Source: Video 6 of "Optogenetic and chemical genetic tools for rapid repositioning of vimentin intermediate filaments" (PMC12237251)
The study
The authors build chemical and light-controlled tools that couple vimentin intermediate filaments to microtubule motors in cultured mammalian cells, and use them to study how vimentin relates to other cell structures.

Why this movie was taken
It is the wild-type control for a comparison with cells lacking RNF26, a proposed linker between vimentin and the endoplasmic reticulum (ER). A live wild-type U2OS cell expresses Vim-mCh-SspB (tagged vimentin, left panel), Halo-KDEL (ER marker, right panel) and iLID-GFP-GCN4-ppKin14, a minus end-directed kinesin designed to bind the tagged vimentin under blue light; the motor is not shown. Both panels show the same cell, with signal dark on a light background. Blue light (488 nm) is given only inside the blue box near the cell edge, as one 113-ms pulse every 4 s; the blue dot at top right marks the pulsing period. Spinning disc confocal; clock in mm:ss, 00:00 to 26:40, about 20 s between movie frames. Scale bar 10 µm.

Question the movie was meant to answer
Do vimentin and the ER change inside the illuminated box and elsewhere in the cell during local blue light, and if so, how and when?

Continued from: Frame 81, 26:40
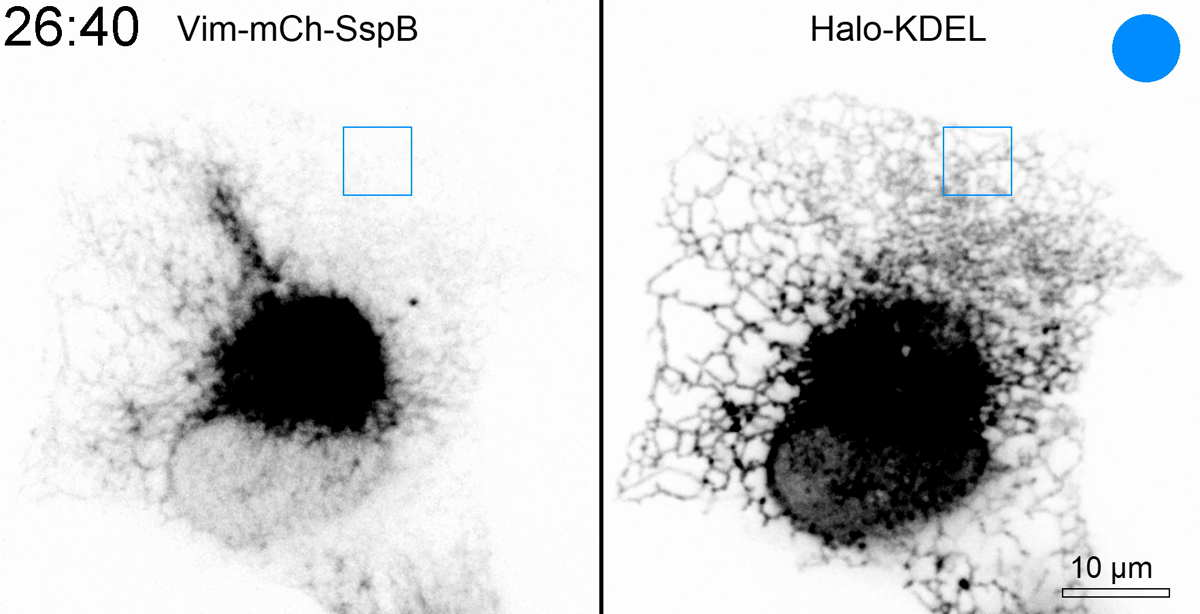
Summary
Vimentin in this cell behaves as an entangled, connected network that minus end-directed motors can contract. Blue light presumably recruits kinesin-14 to the tagged filaments, though the motor is not shown. At 00:00 thick bundles extend toward the box. By 02:00 they have drawn in 1–2 µm and fused into one body, and by 05:00 its edge is sharp. The body shortens from both ends, its far end moving about 5 µm toward the light while the lit edge retreats. Shortening is fastest at 05:00–07:40, then slows as the body rounds up beside the nucleus (about 10:00–14:20). Its length falls from about 29 to 17 µm by 17:40. Later it mainly shifts toward the nucleus, and it nearly stalls after 21:00, when the lit edge has retreated roughly 8–10 µm. Packed filaments, the nucleus and remaining anchors probably resist further pulling.

Dense ER gathers over the compacting vimentin from 00:40–01:00 and joins the perinuclear ER by about 04:40. An ER-free spot in the perinuclear ER travels about 2.7 µm toward the light by 07:40, then returns toward the nucleus with the vimentin body, so membrane follows vimentin in both directions. Peripheral tubules persist and keep remodelling, presumably held by microtubules or other contacts and supplied through the continuous membrane. Coupling therefore looks strong in the core and partial at the periphery.

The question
Partly answered. Both structures change, in the box and beyond it. Box vimentin falls about 40% by 01:20, pauses until 03:00, and is near background by 07:40; steady vimentin signal elsewhere makes bleaching a poor explanation. Box ER falls by about 40% by 06:20, then stays roughly level as a mesh to 26:40. Outside the box, vimentin compacts beside the nucleus and dense ER follows, clearest in the 00:00, 05:00, 14:20 and 26:40 frames. Local light thus precedes a cell-scale rearrangement. This movie has no pre-light period, unlit control, motor channel or recovery period. In the paper's whole-cell-light movie, peripheral vimentin and ER stay level for 5 dark minutes and drop within a minute of light, which supports light as the cause. The movie cannot assign coupling to RNF26. In the single RNF26 knockout movie, box ER still falls by about 70% and ER still gathers with the condensing vimentin, so RNF26 is unlikely to be the only link (one cell each, of different shape). In other work RNF26 binds perinuclear vimentin and concentrates ER near the nucleus (PMC10505911).

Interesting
1. ER in the vimentin-depleted sector stays a fine mesh, while ER on the left flank forms open polygons. Local microtubules or ER-shaping proteins may set this architecture. The difference is clear, its cause unknown. Test: image microtubules and super-resolved ER, then briefly depolymerize microtubules.

2. The far-left bundle thins but keeps most of its length to 26:40. It may be anchored at adhesions or through plectin, or simply recruit less motor. Persistence is fairly certain, anchorage is a guess. Test: image adhesions and motor, cut the bundle by laser and look for recoil, or deplete plectin.

3. The nucleus may be dragged along with the compacted vimentin: between 05:00 and 26:40 both its side borders shift about 1–2 µm toward the left flank, and the vimentin body moves about 1.3 µm the same way while the cell outline hardly follows. It does not move away from the body, so a simple push is unlikely. I am fairly sure of the shift but not of its cause, since slow nuclear migration could do the same. Test: 3D imaging with lamin and substrate markers, with and without light.

